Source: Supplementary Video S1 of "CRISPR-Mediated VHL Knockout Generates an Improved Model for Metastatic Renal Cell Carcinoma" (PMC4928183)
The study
The authors use lentiviral CRISPR/Cas9 to knock out the tumour suppressor VHL in RENCA cells, a mouse renal cell carcinoma line, and compare knockout (RVN) and control (RC) cells in culture and after implantation in mice.

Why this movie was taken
It is the control half of a pair showing undisturbed cells in culture; Video S2 is the same recording of RVN cells. RC cells are RENCA cells expressing firefly luciferase and given CRISPR guides against Renilla luciferase instead of VHL. Single panel, phase contrast, 10X objective, no fluorescent marker shown. One image every 15 min for 18 h (73 frames). No clock or scale bar is visible in the first and last frames. No scratch is made in this recording.

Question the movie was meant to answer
What shape do control cells have, how do they contact their neighbours, and how do they move over 18 h, for comparison with VHL knockout cells?

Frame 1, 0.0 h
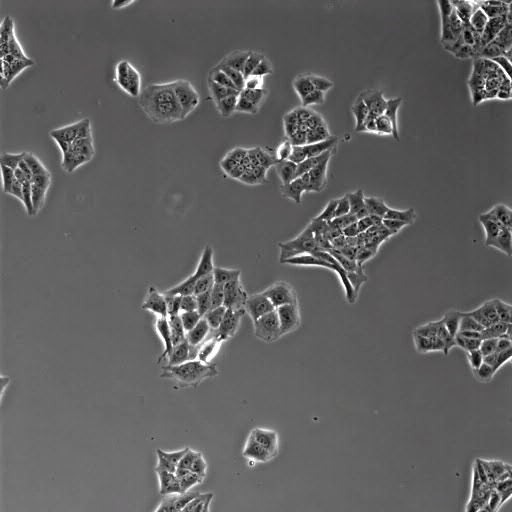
RENCA cells come from a mouse kidney carcinoma but keep much of the behaviour of tubular epithelium, sticking to their neighbours and growing as sheets. These controls carry guides against an irrelevant target, so their VHL should be intact. In normal oxygen, VHL is part of a ubiquitin ligase that marks hydroxylated HIF-alpha for destruction. In other renal cells, losing VHL can stabilise HIF, weaken cadherin junctions and favour a mesenchymal, migratory state. This recording sets the baseline for cell shape, contact and movement.

At the start the culture is sparse, yet almost every cell belongs to an island, from pairs to groups of several dozen. They probably arose by division of attached founders that stayed together, perhaps with some clumping at plating. Inside the islands, the cells pack as polygons, each nucleus showing dark nucleoli, and meet along continuous borders, some of them phase-bright where cells are thicker or slightly separated. Many island margins curve inward between pointed corners, which suggests contractile tension held at a few adhesions; the four-cell island instead spreads a thin, rounded lamella. Cells are not uniform: elongated ones line the edge of the largest central island, and a few bright, raised cells could be dividing, dying or loosely attached. One frame cannot show whether the islands move.

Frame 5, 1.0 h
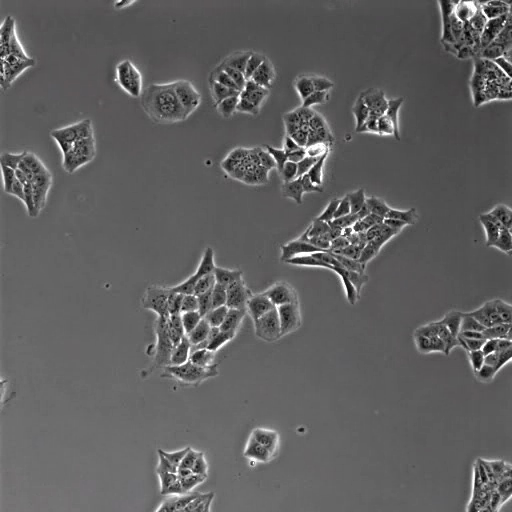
The islands hold their places while single cells inside them change shape within minutes, so over this hour motion is mostly local remodelling, with little migration. The three most conspicuous raised cells from the start lose their height by about 0.8 h: in the fan-shaped island, at the bridge between the small central islands, and at the edge of the lower large island. The last two are each replaced by what look like two flat, dark cells. That pattern fits daughters respreading after mitosis and staying attached, which favours division over loose attachment. Separated chromosomes are not resolved, so this remains probable.

Meanwhile, an elongated cell beside the bridge shortens and rises, and one in the upper corner island rounds up; both could be entering mitosis. Bright, granular material in the middle of the largest island might instead be a dying cell. Along the outer side of the lower island, edge cells spread a broad, thin lamella and the bright slits between them close, probably through actin-driven protrusion and renewed contact.

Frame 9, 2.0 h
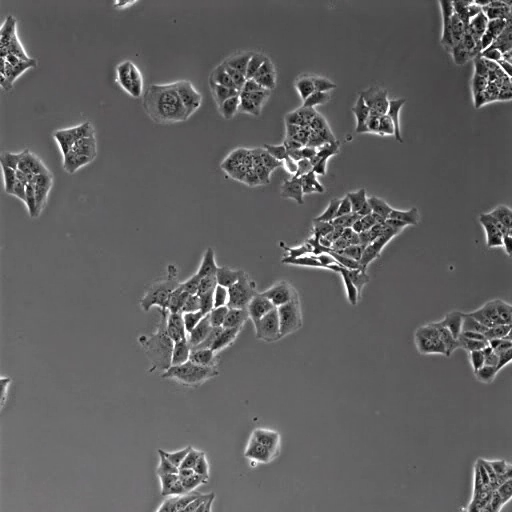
Single cells keep rising and flattening inside islands that hold their places, and the two suspected mitoses run the expected course. The tall cell at the bridge loses its height by about 1.5 h, leaving small, dark, flat cells within the group, and the rounded cell in the upper corner island also flattens by 2.0 h. Division with retained attachment remains the best reading, although chromosomes are still unresolved.

At the pointed corner of the largest island, an edge cell thickens from 1.2 h, is tallest around 1.5-1.8 h, then gives way to thin, dark processes separated by bright gaps. This could be a rapid division or a contraction followed by respreading. The granular patch in that island's centre fades, leaving small dark cells, which weakens my suggestion of a dying cell.

In the lower island, one interior cell narrows and bright gaps outline it, perhaps as it rounds or neighbours pull on its junctions. On the outer side, edge cells extend ragged lamellae but remain attached.

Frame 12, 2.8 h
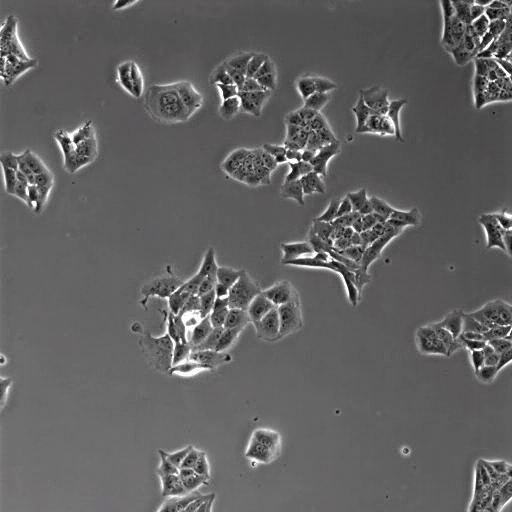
The cells continue to round and respread one at a time within islands that stay put. In the lower island, the interior cell outlined by gaps gives way by 2.2-2.5 h to what look like two small dark cells with a bright cleft between them. This favours mitotic rounding and division over passive pulling by neighbours. Nearer the outer side, a second interior cell shrinks from its neighbours and by 2.8 h stands round and bright, probably entering mitosis.

Edge cells change faster. The flat cell at that island's lower margin keeps its lamella until 2.5 h, then narrows to a thick spindle within one 15 min interval. That could be pre-mitotic rounding or an actomyosin contraction that breaks weak adhesions. On the outer side, the thin lamellae withdraw and a concave notch deepens between two edge cells, so protrusion here is reversible.

At the largest island's pointed corner, the thin processes widen into a flat cell above a spindle-shaped one, consistent with respreading after either division or contraction. The four-cell island barely changes.

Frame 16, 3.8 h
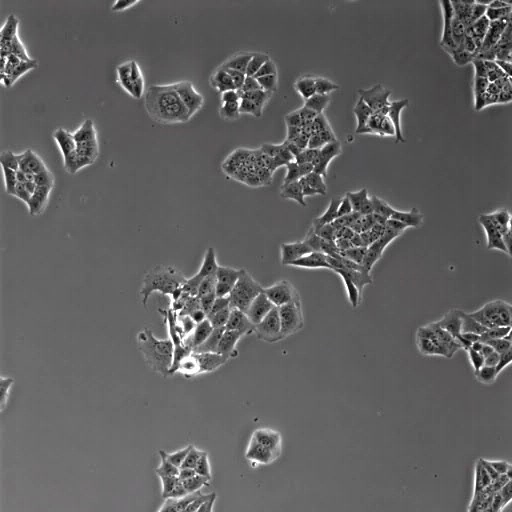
The lower island now pulls open along its outer side more widely than the other islands, so junctions in one culture probably carry unequal loads. Its flat cell at the lower margin, already a spindle at 2.8 h, keeps shortening and by 3.8 h is round with a bright halo. This favours pre-mitotic rounding over simple contraction, though no division is visible yet.

The round interior cell probably completes mitosis: between 2.8 and 3.2 h it gives way to two bodies, one small, round and dark, the other paler and pear-shaped, with bright material between them. The gaps around them then widen, and nearby edge cells thin into strands around the notch, probably because actomyosin tension outpaces their adhesion.

Smaller breaks open elsewhere. In the fan-shaped island, an edge cell that had drawn in by 2.8 h leaves a small, dark body on each side of a bright cleft by 3.2 h, another probable division, and the lower one flattens against its neighbour by 3.8 h. In the four-cornered island beside the leftmost complete one, withdrawal at the upper edge leaves a V-shaped notch. Other contacts recover: bright clefts at the bridge shrink as its cells flatten, and the raised cell at the tip of the leftmost complete island settles.

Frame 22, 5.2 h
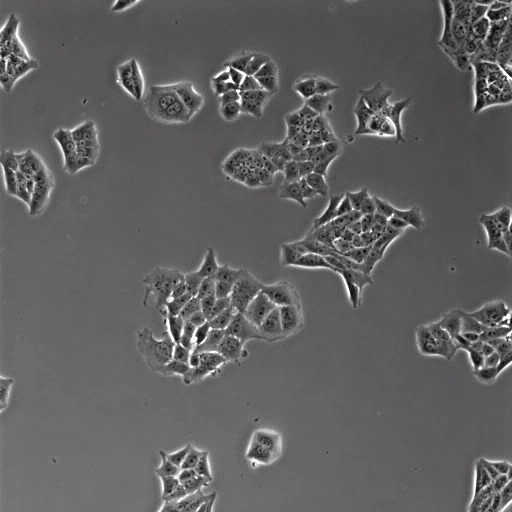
The lower island repairs itself: its cells respread and rejoin faster than tension can pull them apart. The strands on its outer side thicken into ordinary cell bodies, and by 5.2 h the wide bright gaps are mostly narrow borders between polygonal cells. The loss of contact was therefore largely reversible, probably through renewed actin-driven spreading and cadherin adhesion, though neither is visible here. The outer notch between the two lamella-bearing cells persists.

The round cell at the lower margin stays tall at 4.0 h, collapses by 4.2 h, and small, flat cells then occupy its place, which supports mitosis. In the interior, the pear-shaped cell still stands outlined by gaps at 4.5 h, then it and its round, dark partner flatten into the sheet, as expected of respreading daughters. Close by, another interior cell is narrowing at 5.2 h.

The clefts at the bridge also close. The fan-shaped island begins a new cycle instead: a cell near its edge narrows by 4.5 h, turns refractile at 4.8 h and leaves small, dark cells among wide clefts by 5.0 h, probably by division. Its inner neighbour becomes angular between bright clefts at 5.0-5.2 h, perhaps in early mitotic rounding or contraction.

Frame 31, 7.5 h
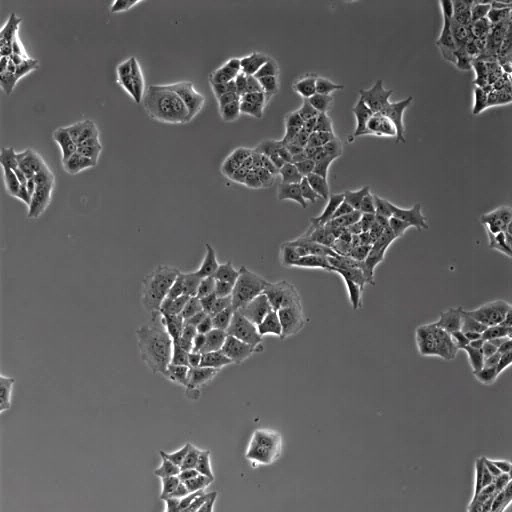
Cells keep rounding and respreading while the sheets hold together. In the lower island, the cell narrowing at 5.2 h is round with a bright halo at 5.8 h and irregular at 6.0 h; small, dark cells flank a bright cleft at 6.5-7.0 h, which narrows by 7.5 h. That sequence favours division. On the outer side, the two edge cells spread their lamellae until they nearly meet, largely closing the persistent notch, while the lower margin pushes out small paddle-like lobes, probably actin-driven.

Between 7.2 and 7.5 h, one cell of the rounded four-cell cluster joined to this island abruptly contracts. It withdraws its lamella and leaves a concave edge and bright slits against its neighbours; mitotic entry or actomyosin contraction could do this.

In the fan-shaped island, the angular cell turns refractile by 5.8 h and small, dark cells occupy its place by 6.2 h. A cell on the curved margin then withdraws its lamella by 6.5-6.8 h, brightens at 7.0 h and gives way to two dark cells separated by a bright cleft at 7.2 h, so two more divisions are likely there.

A corner cell of the central islands meets the edge of the largest island by about 7.0 h, the first join between them. Spreading edges bridge the narrow space; neither island visibly travels across it.

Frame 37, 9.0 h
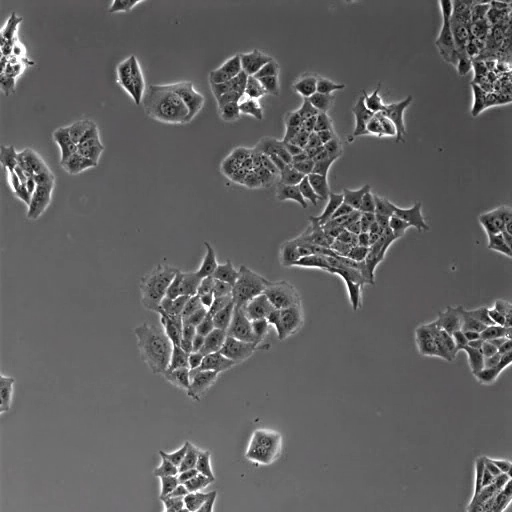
The contracting cell in the four-cell cluster now runs what looks like a complete division, which favours mitotic entry over simple contraction. It shortens and brightens between wider gaps by 8.0 h, turns irregular and highly refractile at 8.2 h, perhaps with blebbing at cytokinesis, and by 8.5 h gives way to small cells separated by bright clefts. By 9.0 h two small, dark cells lie flatter between their neighbours. Chromosomes remain unresolved, but the neighbours hold their places and contacts partly re-form within about an hour.

Other cells enter similar shape changes. In the fan-shaped island, a cell along the lower edge draws in from 8.0-8.2 h, a bright mass fills its place by 8.8 h, and small, dark cells flank the gap by 9.0 h, probably after division. In the lower island's interior, bright gaps open around a narrowing cell from 8.5 h. The upper cell of the small star-shaped group shrinks, leaving thin processes, probably retraction fibres. Mitotic entry or contraction could explain these last two.

The outer notch reopens partly and the lobe at the lower tip shrinks, although a smaller one persists on the underside, so edge protrusion stays largely reversible without moving the islands.

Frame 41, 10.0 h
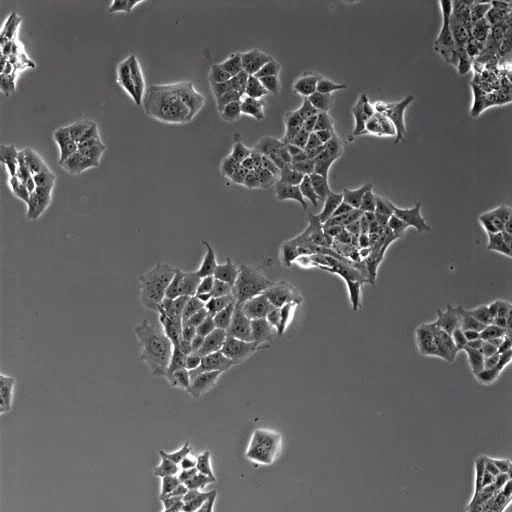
Several of the shape changes under way at 9.0 h now resolve, and most fit division. In the lower island, the narrowed interior cell brightens by 9.2 h, then small dark cells sit either side of a bright cleft. In the star-shaped group, the shrunken upper cell rounds by 9.2-9.5 h and breaks into irregular small bodies by 9.8 h. A cell inside the largest island rounds by 9.5 h, elongates brightly by 9.8 h and leaves small refractile bodies, so division or blebbing death remain possible. The fan-shaped island's bright edge cell flattens.

Between 9.8 and 10.0 h, another flat cell in the former four-cell cluster abruptly collapses to a bright-edged spindle, probably entering mitosis as its neighbour seemed to, though contraction alone could do this.

Slender paddle-like lobes grow from the left small central island and the fan-shaped island, probably exploratory actin-driven protrusions, while the islands themselves stay put.

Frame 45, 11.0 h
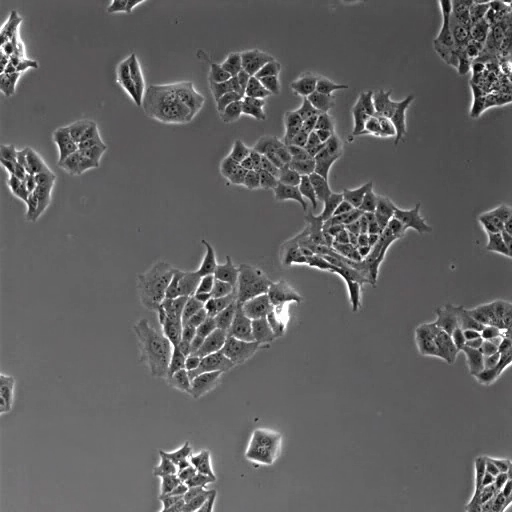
Several shape changes left open at 10.0 h now resolve, mostly in favour of division. In the largest island's interior, the refractile bodies vanish by about 10.5 h and small dark cells with continuous borders fill the area, which weakens the case for blebbing death. At that island's lower edge, a raised, elongated cell turns irregular at 10.2 h and is flat by 10.5 h, so the concave edge becomes a smooth, thin arc, probably under actomyosin tension. In the star-shaped group, the broken-up bodies give way to flat cytoplasm with a ragged outer margin, consistent with daughters respreading.

The collapsed cell in the former four-cell cluster shortens from a spindle, is round by 10.5-10.8 h and becomes irregular and brilliantly refractile at 11.0 h. Its neighbour took a similar course before small cells appeared, so this is probably late mitosis, though daughters are not yet visible.

In the fan-shaped island, the bright clefts narrow while its slender lobe lengthens; the left small central island withdraws its lobe. The islands still hold their places.

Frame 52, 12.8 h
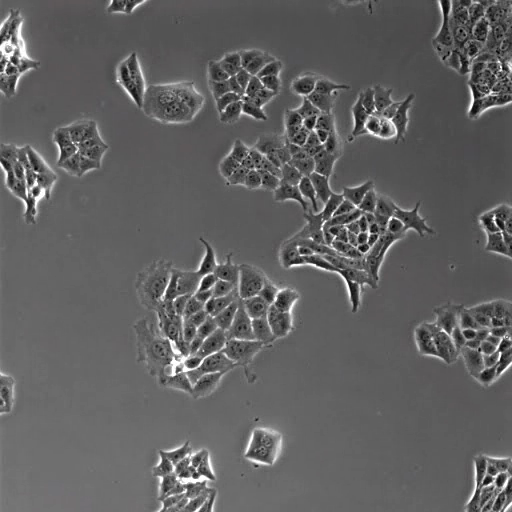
The right-hand cluster of the lower island, once four cells, continues its closely spaced shape cycles, and three of the four original cells have now probably divided. The refractile cell gives way by 11.2-11.5 h to narrow, dark cells under a bright rim, which flatten by 12.0 h and support late mitosis. Its upper neighbour withdraws its lamella by 11.2 h, stands small and ringed by a bright halo at 12.0 h, and is replaced by two small, dark cells at 12.2 h that spread by 12.8 h. Such timing could reflect shared ancestry, but that is a guess. The fourth cell stays flat.

At the opposite margin, the existing gap beside the large outer cells widens by 12.0-12.2 h, and a narrowed cell there becomes irregular, with round, refractile bodies, by 12.8 h. Late mitosis or blebbing death would both fit.

The elongated pair touches the flat island beside it by 12.8 h. Inside that flat island, the bright border between a large two-nucleus cell and its single-nucleus neighbour fades from about 11.5 h, perhaps because the cells overlap, flatten or begin to fuse.

A new paddle-tipped process grows from the lower island's underside between 12.0 and 12.8 h, while the fan-shaped island withdraws its lobe. Protrusion stays exploratory, and the islands still barely move.

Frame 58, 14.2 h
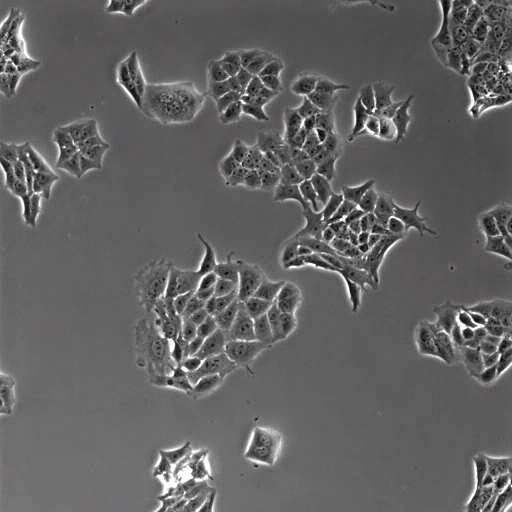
The lower island's cells repair another local break, and the outcome favours division over blebbing death for the refractile cell left open at 12.8 h. Its bright, irregular bodies shrink by 13.2-13.5 h to one round body beside narrow, dark cells. By 14.2 h flattened cells bridge the site, although the gap beside the large outer cell stays open and two daughters cannot be proved. In the former four-cell cluster, the bright rim fades and cells form a smooth, rounded edge with continuous contacts. The paddle-tipped process below shrinks to a thin strand, another protrusion that leads to no migration.

In the tailed island at the opposite side of the culture, the bright, raised cell near the tip gives way by 13.2-13.5 h to a small, dark cell and a narrow cell in the tail, one on each side of a bright cleft, probably daughters.

In the flat island, no border remains clear by 14.2 h, and three nuclei lie in what looks like one cytoplasm. Fusion is possible, but overlap or flattening could hide the border.

New disturbances begin elsewhere. Near the pair of large edge cells, clefts open from about 13.8 h around two adjacent, narrowing cells. Below the lower island, a cell at the outer edge shrinks by 13.5 h beside a refractile mass; mitosis, contraction or death could explain this.

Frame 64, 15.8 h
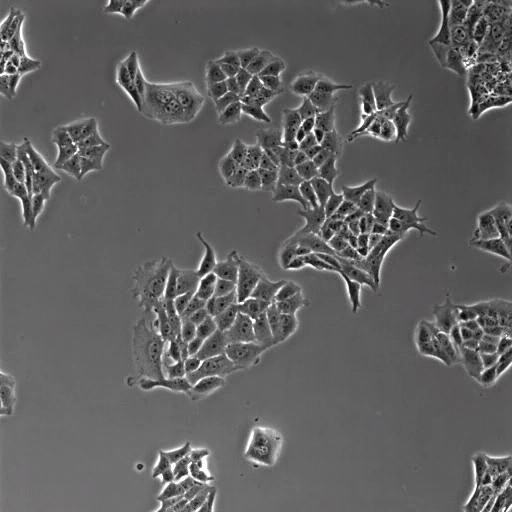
The islands again close most of their local breaks, and the disturbances open at 14.2 h now look more like division than death. Near the pair of large edge cells, the two adjacent narrow cells become irregular together at 14.8 h, small, dark bodies replace them at 15.0 h, and a tight mosaic of cells fills the site by 15.8 h. Below the lower island, two small, dark cells face each other across the site of the shrunken edge cell by 14.5 h, and the refractile mass dwindles. A cell on the other margin brightens in turn at 14.8-15.2 h, and a bright gap remains there at 15.8 h.

In the star-shaped group, the outer cell narrows by 14.5 h, brightens at 14.8-15.2 h, turns irregular and gives way by 15.8 h to thin processes and small, dark cells, probably another mitosis. A bridge cell narrowed between clefts is followed by smaller dark cells in a row by 15.2-15.8 h, probably also by division.

The upper corner island differs. At the notch between its two parts, a narrow, dark body turns into a cluster of bright granules between 15.5 and 15.8 h. Blebbing death would fit, though settled debris cannot be excluded.

At the lower island's outer corner, a cell extends a blunt-tipped process beyond the margin, probably actin-driven, while the gap beside the large outer cell persists. The island itself stays put.

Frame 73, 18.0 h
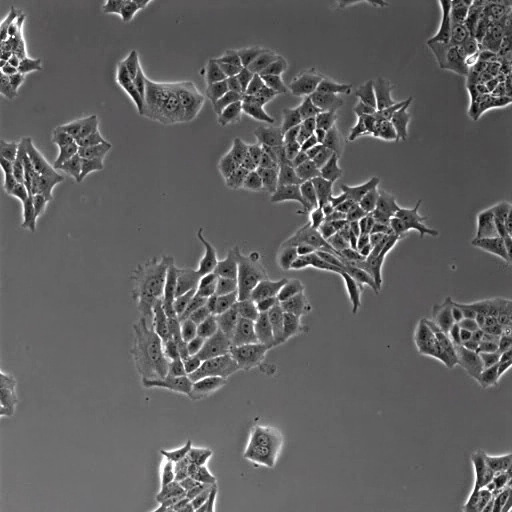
The cells close the recording much as they began, dividing or contracting one by one inside cohesive islands. In the lower island, the last undivided cell of the former four-cell cluster narrows by 16.0 h, bright gaps surround it until about 17.0 h, and small, dark cells lie either side of a bright cleft, probably after mitosis. All four original cells have then probably divided between about 8 and 17 h. The long-lived gap beside the large outer cell has also nearly closed, so that break was repairable.

At the neck joining the largest island to the central ones, a cell narrows by 16.5 h, rounds by 17.0 h, turns irregular by 17.2 h and leaves small bodies in a row by 17.5 h, again resembling division. Its flat neighbour then shrinks by 18.0 h, leaving thin processes, perhaps retraction fibres; mitotic entry or contraction would fit. The star-shaped group flattens, consistent with daughters respreading.

In the upper corner island, the bright granules condense into a compact, refractile body by 17.2 h that persists to 18.0 h without visible daughters, which favours death or extrusion over mitosis.

Edge lobes still come and go. Over 18 h, these controls look epithelial: mostly polygonal, attached to neighbours and locally mobile, with little island migration. Whether VHL maintains this requires the knockout recording.

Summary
RENCA control cells live as cohesive epithelial islands in which single cells change shape while neighbours keep the sheet together. Adhesion, edge spreading and tension probably set island form, but no junction or actin marker is shown. From the start, most cells were attached polygons. Cells repeatedly narrowed, rose and were replaced by small, flat cells within about 1-2 h, which best fits mitosis with the daughters staying attached, although chromosomes were never resolved. One body in the upper corner island instead turned granular at 15.8 h and stayed compact and bright, which suggests a death. The lower island shows how repairable the contacts are: it pulled open at 2.8-3.8 h, rejoined by 5.2 h, and largely closed later breaks by 18.0 h. In its former four-cell cluster, all four cells probably divided, at about 8.2, 11.0, 12.2 and 16.8 h. Edge cells extended and withdrew lobes without carrying islands away. Cell cover rose from about 29% to 40% of the field, while nearly all the ground occupied at the start was still occupied at the end. Some neighbouring islands met, apparently by growth and spreading at their margins.

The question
The movie answers the descriptive question clearly for cells in islands. Control cells are mostly polygonal, share continuous borders, reopen and remake contacts, and move mainly by local rearrangement while islands stay nearly in place. The frames at 0.0, 9.0 and 18.0 h show shape and position; 2.8-5.2 h show contacts lost and regained. Shape is not uniform: elongated cells line the largest island's concave edge, and a branched cell sits at its tip by 7.5 h. Single-cell motility is poorly sampled because almost no cells are isolated.

In the paired recording that should be Video S2, many knockout cells are spindle-shaped or branched and scattered, though compact islands remain there too. In the control scratch recording, cells advance as continuous fronts and the gap shrinks by only about a sixth in 18 h, whereas single, elongated cells enter the knockout scratch. These contrasts fit weaker cohesion after VHL loss, but density and starting gap differ and each condition has one recording, so replicates and cell tracking are needed.

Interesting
Islands join without obvious directed migration. A corner of the central islands reaches the largest island by about 7.0 h and a broad neck follows by 11 h; the elongated pair touches the flat island by 12.8 h and stays joined. Growth and spreading may suffice to form larger sheets. Contact is fairly certain, the cause less so. Blocking division and tracking the gaps would test it.

Growth differs between islands, and the slow ones contain large cells with more than one nucleus. The flat island begins with a two-nucleus cell beside a single-nucleus neighbour; their border fades from about 11.5 h, and by 14.2 h three nuclei lie in what looks like one cytoplasm. Cell fusion is possible, but overlap could hide the border. The isolated square island near the bottom shows two nuclei throughout without a clear border between them. Neither gains nuclei, while the fan-shaped island fills with smaller cells through about six probable divisions by 9.0 h. Failed cytokinesis or fusion could produce the large cells, and slow cycling or senescence could keep them from dividing; these causes are guesses. A membrane marker, nuclear label and FUCCI reporter would separate them.

The same two adjacent cells in the star-shaped group stand tall and bright from the first frame to about 16 h, then lower by 18.0 h. This far outlasts ordinary mitotic rounding and may reflect confinement or weak adhesion. Their persistence is fairly certain, the cause is not. Confocal height and traction measurements would test it.

